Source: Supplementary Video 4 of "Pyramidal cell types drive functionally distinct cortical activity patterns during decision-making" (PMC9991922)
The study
The authors image calcium activity across the dorsal cortex of head-fixed mice performing an auditory left/right decision task, in lines labelling different pyramidal neuron types: intratelencephalic (IT, PlexinD1-2A-CreER) or pyramidal tract (PT, Fezf2-2A-CreER), each crossed with Ai162 to express GCaMP6s.

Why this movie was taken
Widefield data were reduced to spatial components by semi-nonnegative matrix factorization (sNMF). Here activity from IT neurons is shown twice, side by side, as a view of the dorsal cortex. Left ("Original components"): rebuilt with components from IT activity. Right ("PT reconstruction"): the same IT data projected onto components from PT activity. Colour is hemodynamics-corrected fluorescence change, ΔF/F, from -10% (light blue) through black to +10% (orange to yellow). Corrected imaging ran at 15 frames per second; playback speed, scale bar, clock and what the mouse is doing in this clip are not given.

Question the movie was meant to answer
How do the two reconstructions of the same IT activity compare, in overall pattern and in spatial detail?

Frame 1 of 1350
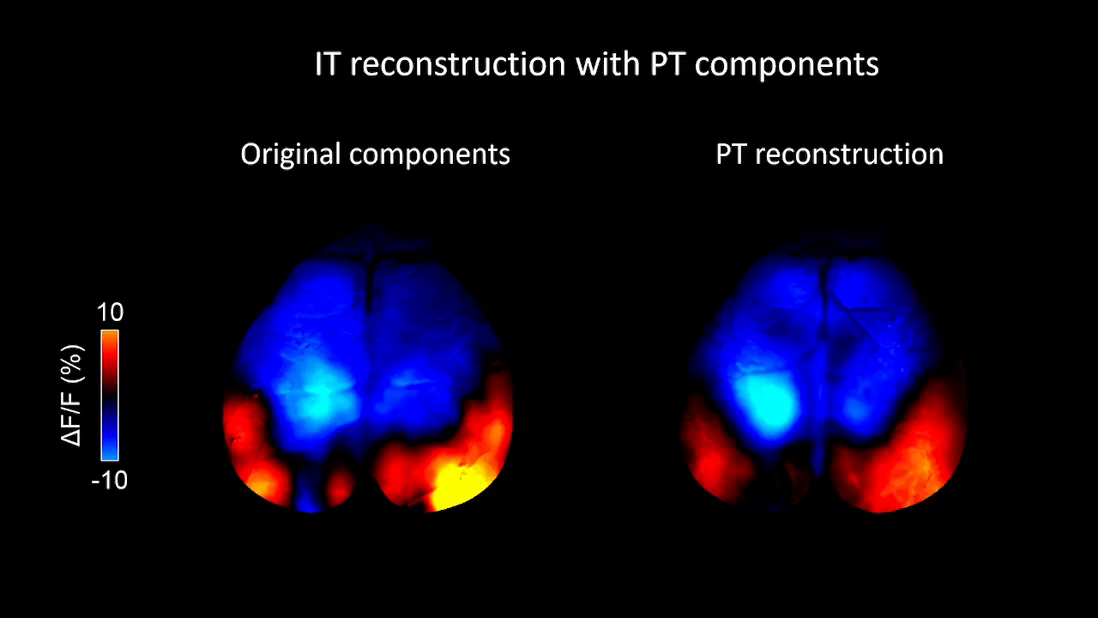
Pyramidal neurons of the mouse dorsal cortex share the same areas but send their output to different places. IT neurons, labelled here through PlexinD1, link cortical areas, the two hemispheres and the striatum. PT neurons, in deep layer 5, drive subcortical targets such as the superior colliculus, brainstem and spinal cord. GCaMP6s brightens as calcium enters during firing, so each point sums many IT cell bodies, dendrites and axons over roughly a second. Projecting IT activity onto PT components asks whether the territories in which PT neurons co-vary can also account for IT activity.

At this moment the IT population is split front to back. Posterior-lateral cortex, probably including visual areas, is above baseline, more strongly in one hemisphere. Frontal and central cortex is below baseline, lowest in a parietal or posterior somatosensory patch of the opposite hemisphere. Below baseline means less activity than average, not necessarily active inhibition.

The PT components keep this broad layout but change its details: the parietal trough becomes more compact and deeper, the strongest posterior activity weakens, and a small posteromedial active patch nearly disappears. The fine vessel-like lines are probably inherited from the PT components, so they are not IT activity. One frame cannot show whether these mismatches persist.

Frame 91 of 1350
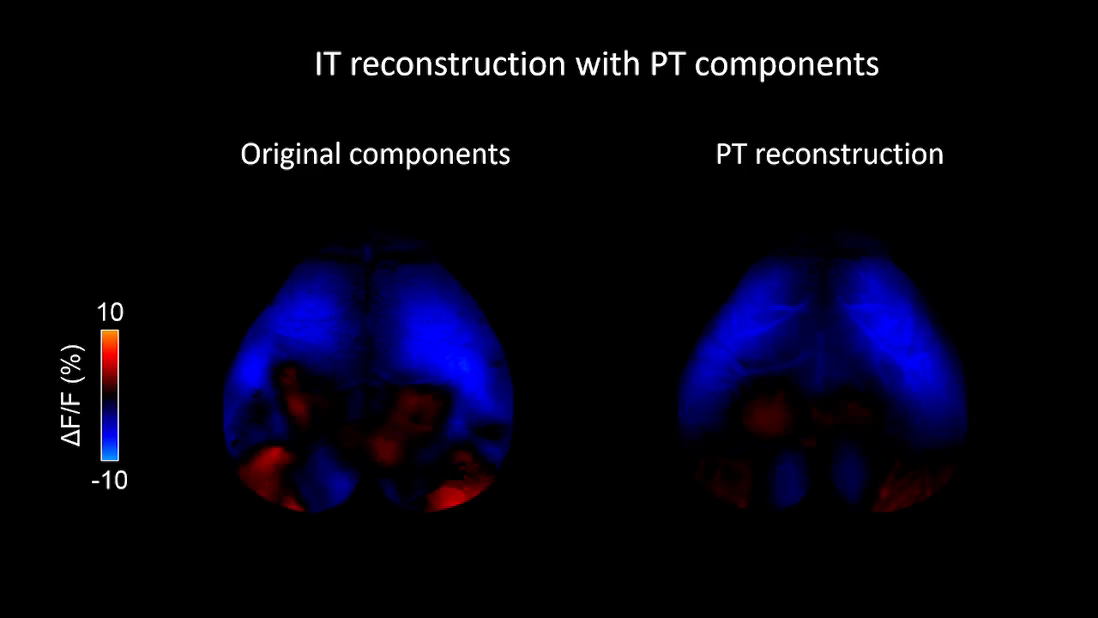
IT activity moves between posterior territories while frontal cortex stays below baseline. Posterior-lateral activity collapses first, leaving a small focus at each lateral edge, perhaps auditory or temporal cortex. The parietal trough deepens briefly, then lifts as medial posterior cortex, probably retrosplenial, becomes active in both hemispheres. Activity then extends forward and sideways into the former trough. Now only weak parietal patches remain, the medial region has dipped, and posterior-lateral cortex is active again. Callosal IT axons or shared thalamic input could pair the hemispheres, though this movie cannot separate them. The deepest frontal-lateral decrease also shifts to the other hemisphere.

The PT components follow the parietal recovery and the medial rise, so those broad territories are partly shared. They largely miss the lateral foci, weaken the renewed posterior-lateral activity, and turn the lopsided medial dip into a nearly symmetrical pair. The mismatches therefore recur as the pattern changes, suggesting that IT neurons co-vary in finer, differently bounded territories than PT neurons.

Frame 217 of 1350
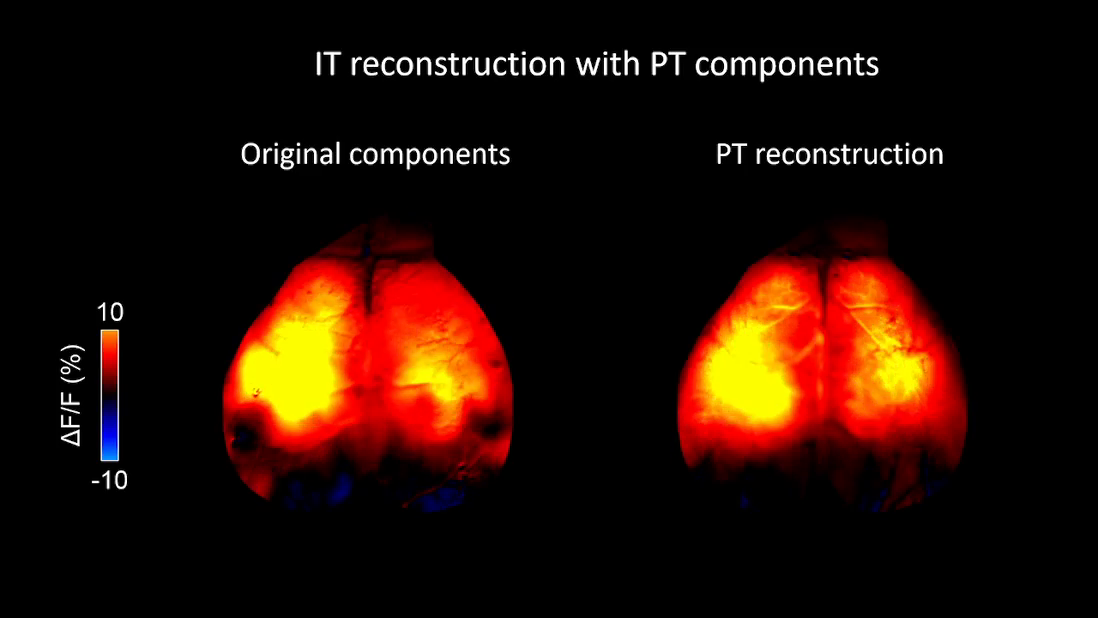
IT neurons swing from a medial-parietal pattern into a strong sensorimotor surge. Medial frontal and parietal cortex rise together in both hemispheres while lateral cortex stays low. This activity fades to a small parietal patch in one hemisphere as most of the cortex falls below baseline, then returns more strongly on that side. Next, posterior cortex dips while activity spreads laterally in the favoured hemisphere. Finally, frontal and probable somatosensory cortex of both hemispheres surge, exceeding +10% over about a third of that hemisphere, while posterior cortex sits near baseline. Movement with its sensory feedback is a likely cause, but behaviour is not shown.

The PT components capture each broad swing, including the lopsided surge. However, they merge two lateral troughs into one band, smooth the notched rear border of the surge, and erase a quiet posterior-lateral spot. Shared large-scale drive thus coexists with IT-specific local territories.

Fine vessel-like lines now appear in the original too, but along different courses: transverse branches from the midline there, an oblique frontal line in the PT version. Each set probably belongs to the mouse that supplied the components, so it reports blood flow or motion rather than firing, and differences between the two sets say nothing about cell type.

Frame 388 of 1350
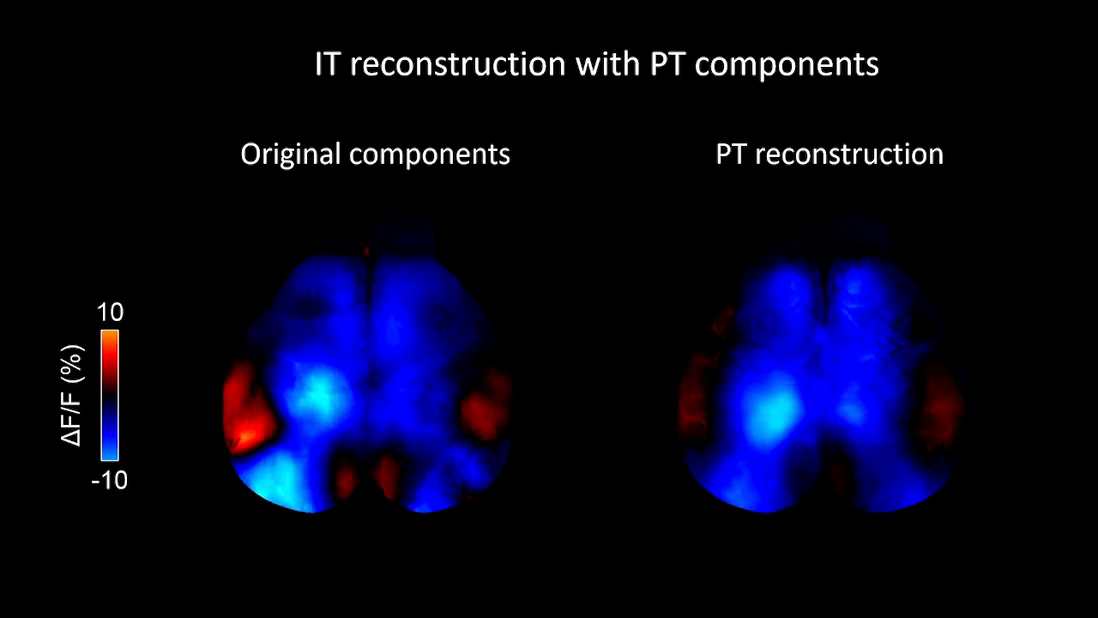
The IT population is still in its surge when the clip is cut, and the movie resumes from a different, already low state. Before the cut, the surge retreats from lateral and frontal cortex and becomes nearly symmetrical in parietal and posterior somatosensory cortex, then both hemispheres brighten widely again while a lateral spot on one side stays low. Mean activity then jumps from about +7% to -9% between frames 304 and 307 and the spatial pattern inverts. GCaMP6s decays too slowly for that, so this is a splice and not a collapse. The vessels and outline continue, so the new clip is probably another trial from the same mouse.

In the new clip, IT activity starts low almost everywhere, deepest in one parietal-somatosensory area and in posterior-lateral cortex opposite, then recovers. Probable retrosplenial cortex rises in both hemispheres and shrinks to two weak foci as lateral, perhaps auditory, foci strengthen beside a deepening posterior-lateral trough.

The PT components follow the parietal surge, the low state and the retrosplenial rise. They miss the first lateral foci, later render them weak and nearly symmetrical, almost lose the medial pair, and flatten the posterior-lateral trough. IT territories therefore stand out most when activity is local. The PT panel reaches the cut slightly earlier, so the brief opposite signs there are a display offset.

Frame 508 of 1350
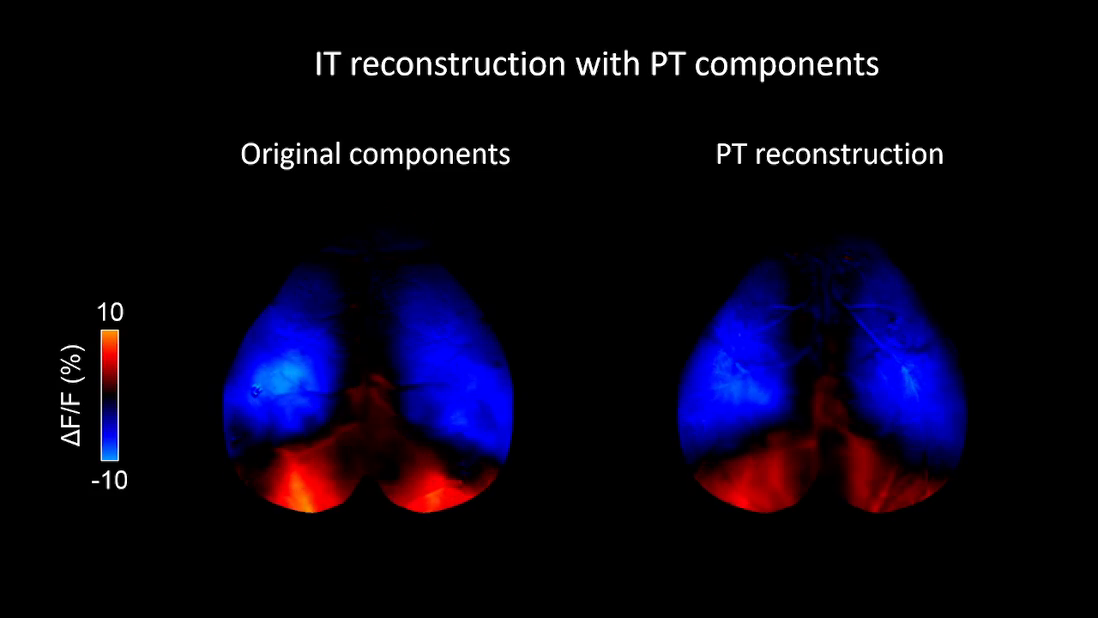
IT activity passes from lateral cortex to posterior cortex, then settles into a front-back split. The lateral, probably auditory, foci strengthen first, and the one on the side of the deep parietal trough exceeds +10%. Probable retrosplenial cortex then rises in both hemispheres as the trough fills, and activity spreads through parietal and posterior cortex while posterior-lateral patches stay low. Lateral activity then fades, the posterior patches join the active zone, and frontal and sensorimotor cortex fall again. A sound response recruiting associative and visual areas could produce this order, but no stimulus is shown. The final pattern barely changes, suggesting a sustained state, perhaps quiet or visually driven.

The PT components follow the retrosplenial rise and the final split well. They weaken the lateral foci, blur the patchy parietal spread, lose one posterior-lateral hole and soften the visual peaks. IT-specific structure is thus clearest when several small territories are active together, and least when the cortex divides into two broad zones.

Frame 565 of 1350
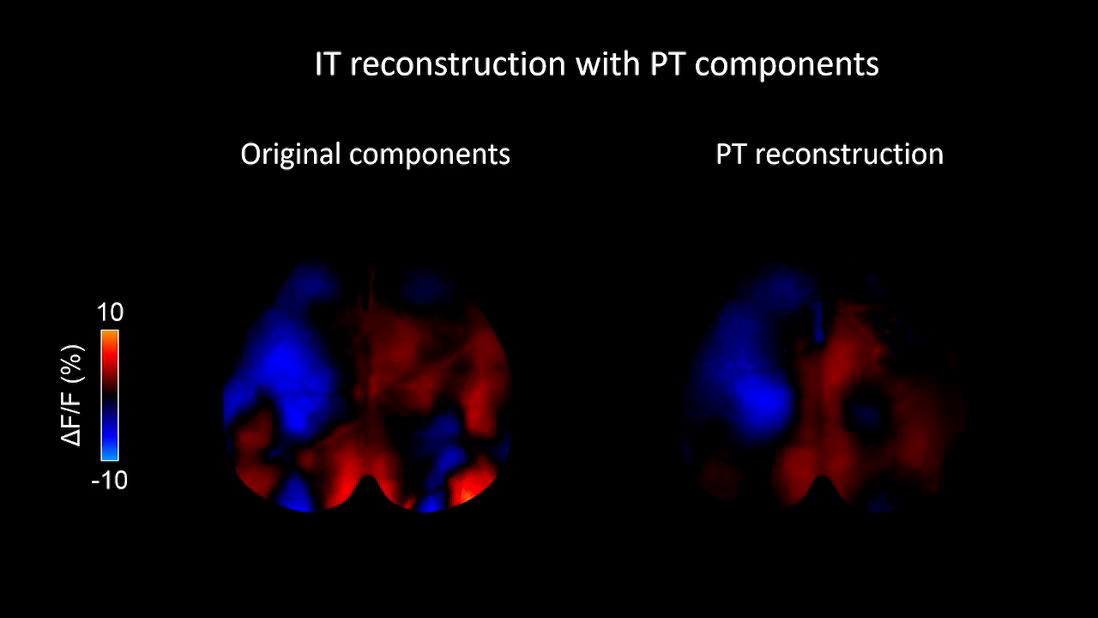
The IT population holds its front-back split for a while, then breaks it into a one-sided pattern. At first only probable retrosplenial cortex dips and recovers, so it can vary independently of the neighbouring visual zone. Posterior activity then fragments into small patches while the parietal trough deepens in one hemisphere. In the other hemisphere, frontal and sensorimotor cortex climbs slowly to baseline, then quickly rises above it. Retrosplenial cortex now rises in both hemispheres, but the trough side stays low despite callosal IT links. Lateralised movement or touch, which mainly engages the opposite hemisphere, could produce this, but behaviour is not shown.

The PT components follow the retrosplenial dip, the slow recovery and the one-sided rise, so even this asymmetry is largely shared. They round the deep trough, shrink the irregular posterior trough opposite to a small spot, and nearly lose the alternating posterior-lateral patches. Fragmentation of the posterior zone thus reveals IT structure that the broad split had hidden.

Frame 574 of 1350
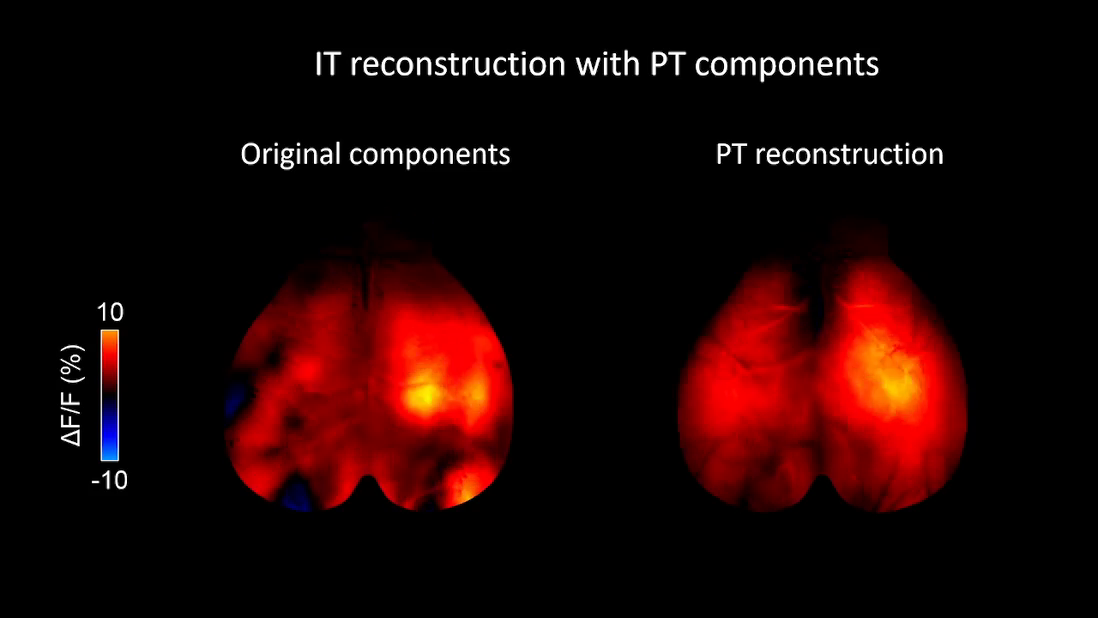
The IT population turns its one-sided activation into a cortex-wide surge, still led by the same hemisphere. Two separate foci, probably in parietal and somatosensory cortex, reach about +12% and +10.5% there. The opposite hemisphere climbs from its deep trough to above baseline, leaving only small lateral and posterior pockets low. Movement with bilateral sensory feedback, or arousal added to a lateralised drive, could recruit both sides; callosal IT axons might contribute, but the spread alone cannot show that.

The PT components reproduce the surge and its asymmetry, but fuse the two foci into one broad peak lying between and slightly ahead of them. They also make the opposite hemisphere smoother and stronger, erase its low pockets, and lose the posterior-lateral peak on the leading side. IT fine structure therefore survives even during strong, widespread activity. The PT panel runs up to one imaging frame ahead, which makes it seem to lift the trough early. When both panels show the same moment, however, the separate foci and low pockets are still missing, so those mismatches are spatial.

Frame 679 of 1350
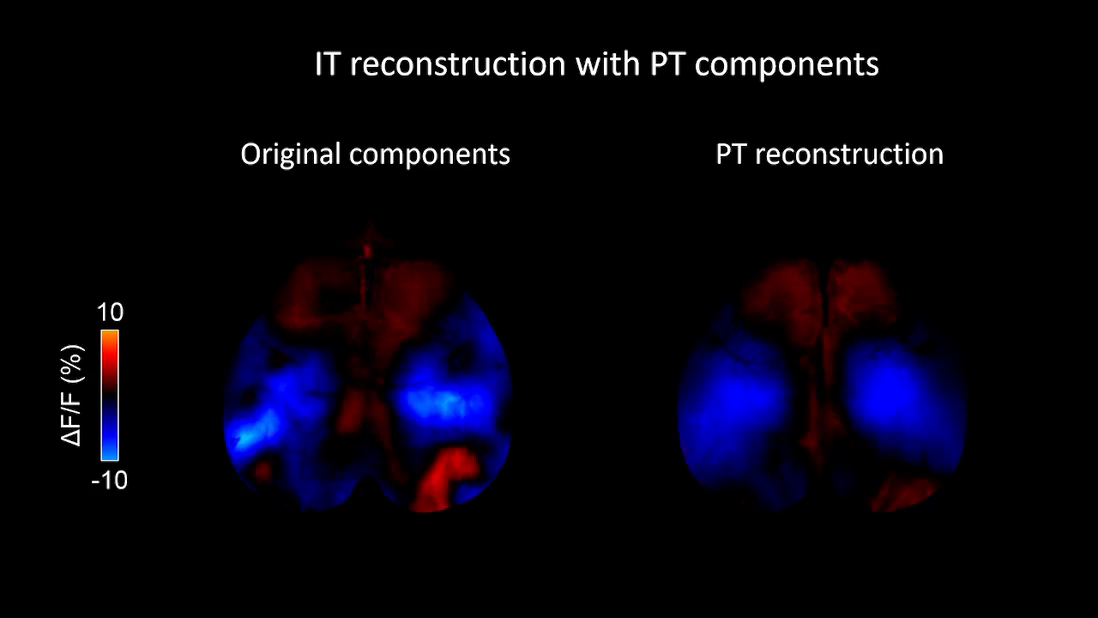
The IT surge becomes bilateral, then ends from back to front. Parietal and somatosensory territories pass +10% in both hemispheres, and the hemisphere that lagged now holds the stronger, longer-lasting peak. Medial posterior cortex, probably retrosplenial and medial visual, falls below baseline while this peak persists, so the surge is not uniform arousal. Parietal cortex drops next, first on the originally leading side, leaving weak frontal activity and two deep troughs as the medial posterior dip recovers. Movement-related drive ending region by region would fit, with GCaMP6s decay slowing the apparent fall; behaviour is not shown. A posterior-lateral, probably visual, patch outlasts the collapse on one side, suggesting separate input.

The PT components follow the peak, medial dip and frontal remnant. They fuse the paired foci, understate the late asymmetry, weaken the early lateral troughs and shrink the posterior-lateral patch to a faint rim. Finally they turn irregular, differently placed troughs into a nearly symmetrical rounded pair, so IT-specific territories also shape the decline.

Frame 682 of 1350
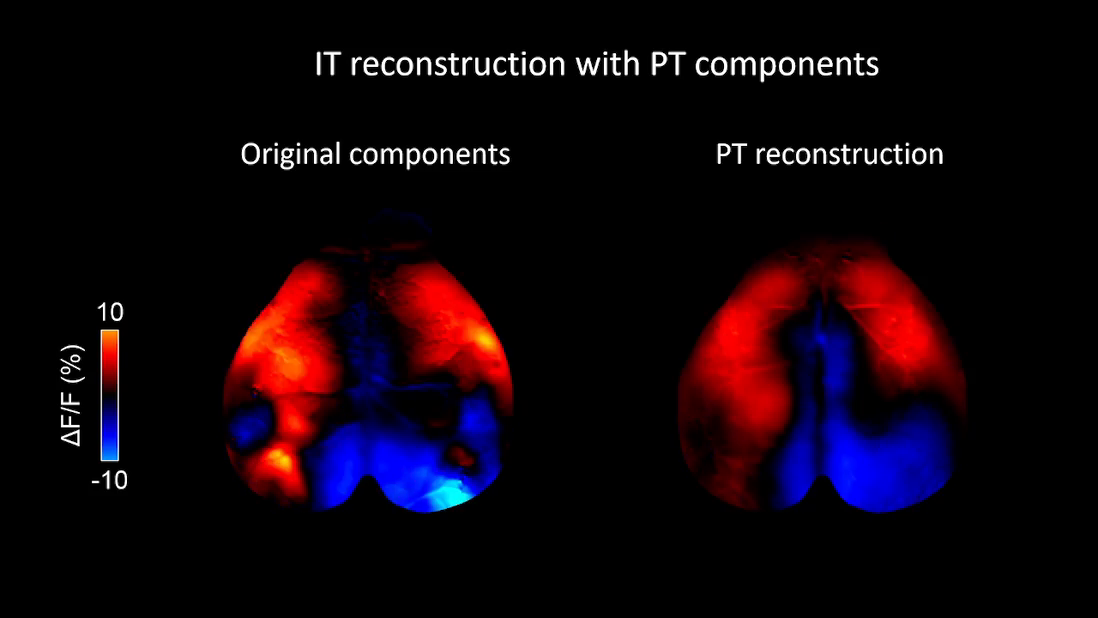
The movie is cut here for a second time, so the leap from a fading surge to strong frontal activity should not be read as an IT response. Almost the whole activity pattern is replaced within three frames, in both reconstructions. The vessels and outline of the original stay the same, and the cut comes about 375 frames after the first one. The new clip is therefore probably another trial of the same mouse, with clips of equal length, rather than another animal.

In this clip, IT neurons are active in lateral frontal and probable somatosensory cortex of both hemispheres, while midline, probable retrosplenial and medial visual cortex lie below baseline. Movement or whisker and face touch could drive such a pattern, but behaviour is not shown. One hemisphere adds posterior-lateral foci beside a rounded lateral trough; the other has only a small active island beside its low posterior cortex.

The PT components keep the lateral-medial division and the posterior asymmetry. They flatten the foci, fill the rounded trough, erase the island and even out the deepest posterior decrease. The loss of local IT structure thus recurs across clips, though one animal cannot show how general it is.

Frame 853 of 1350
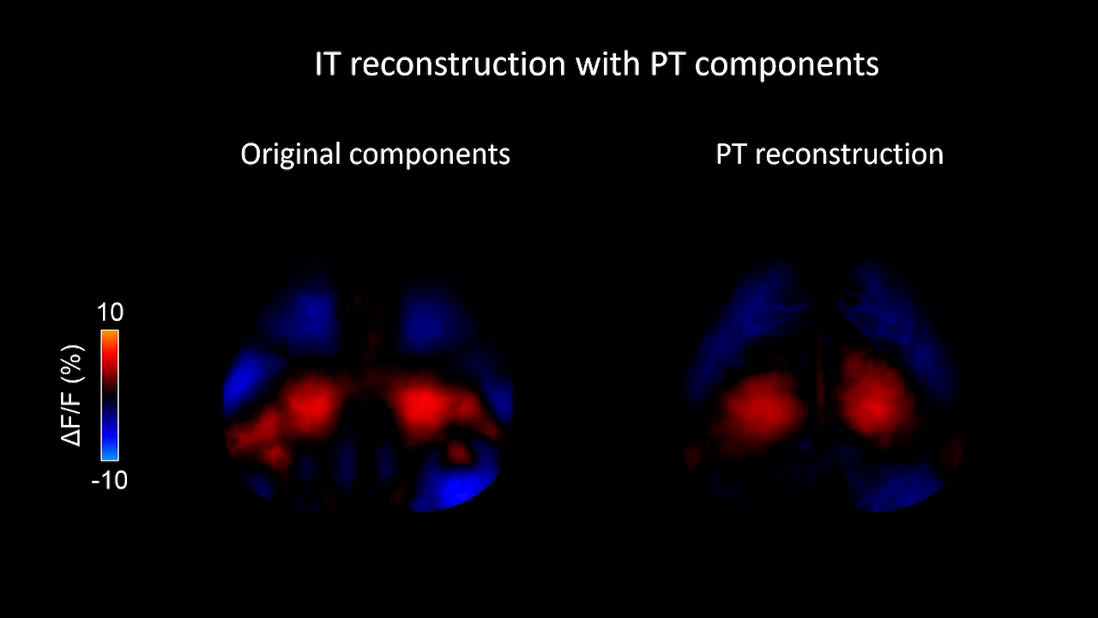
IT activity withdraws from frontal and sensorimotor cortex, then restarts from the lateral edges inward. Most of the cortex drops below baseline first. A posterior-lateral, probably visual, patch then rises in one hemisphere while its counterpart stays low, and a deep parietal trough forms on that low side. The patch next reverses, leaving posterior-lateral troughs on both sides as lateral, probably auditory, foci strengthen. Probable retrosplenial cortex then rises in both hemispheres, but falls again as activity moves into paired parietal territories. This resembles the lateral-to-retrosplenial-to-parietal order seen earlier, suggesting a recurring route of recruitment, perhaps sound-triggered; no stimulus is shown.

The PT components follow the collapse, the retrosplenial rise and the parietal pair. They render the one-sided visual patch faintly, nearly miss the first auditory foci, then smear them into broad posterior activity. Finally they round the parietal pair, dropping its lateral arms and most of the bridge across the midline. Shared drive thus explains the broad sequence, while IT territories subdivide it.

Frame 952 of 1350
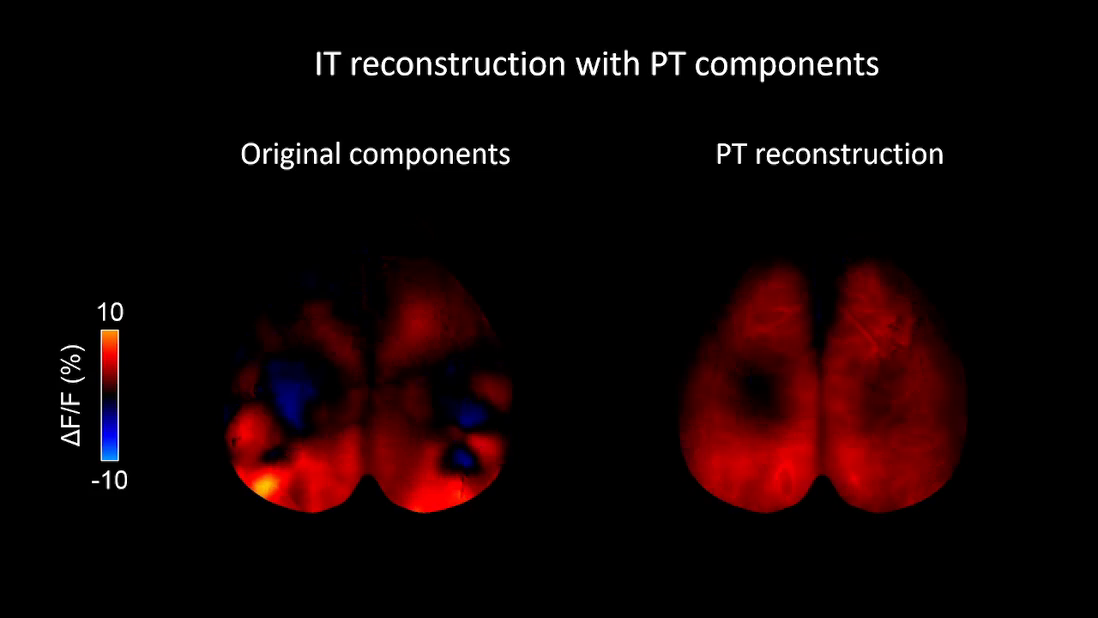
IT activity leaves the parietal pair and builds in posterior, probably visual, cortex, then spreads forward. Probable retrosplenial cortex rises first. One hemisphere's visual zone strengthens next, while its counterpart, the deepest trough at first, recovers from its medial side and joins later. Both zones eventually exceed +10% while sensorimotor cortex stays low. Visual input or a change in arousal could drive this, with callosal IT axons perhaps contributing to the delayed partner; no stimulus is shown. Frontal cortex then rises above baseline quickly as the visual peak declines, perhaps at movement onset.

The PT components follow the one-sided lead and the bilateral visual phase, but flatten the peaks and straighten their notched front border. As the frontal rise begins, they keep rounded, shallower parietal troughs, but lose two small pockets in the opposite hemisphere and dim the posterior-lateral peak. In the last frame the PT panel has moved on to the next imaging frame, so its almost even activity across the cortex cannot be compared with the troughs the IT original still shows.

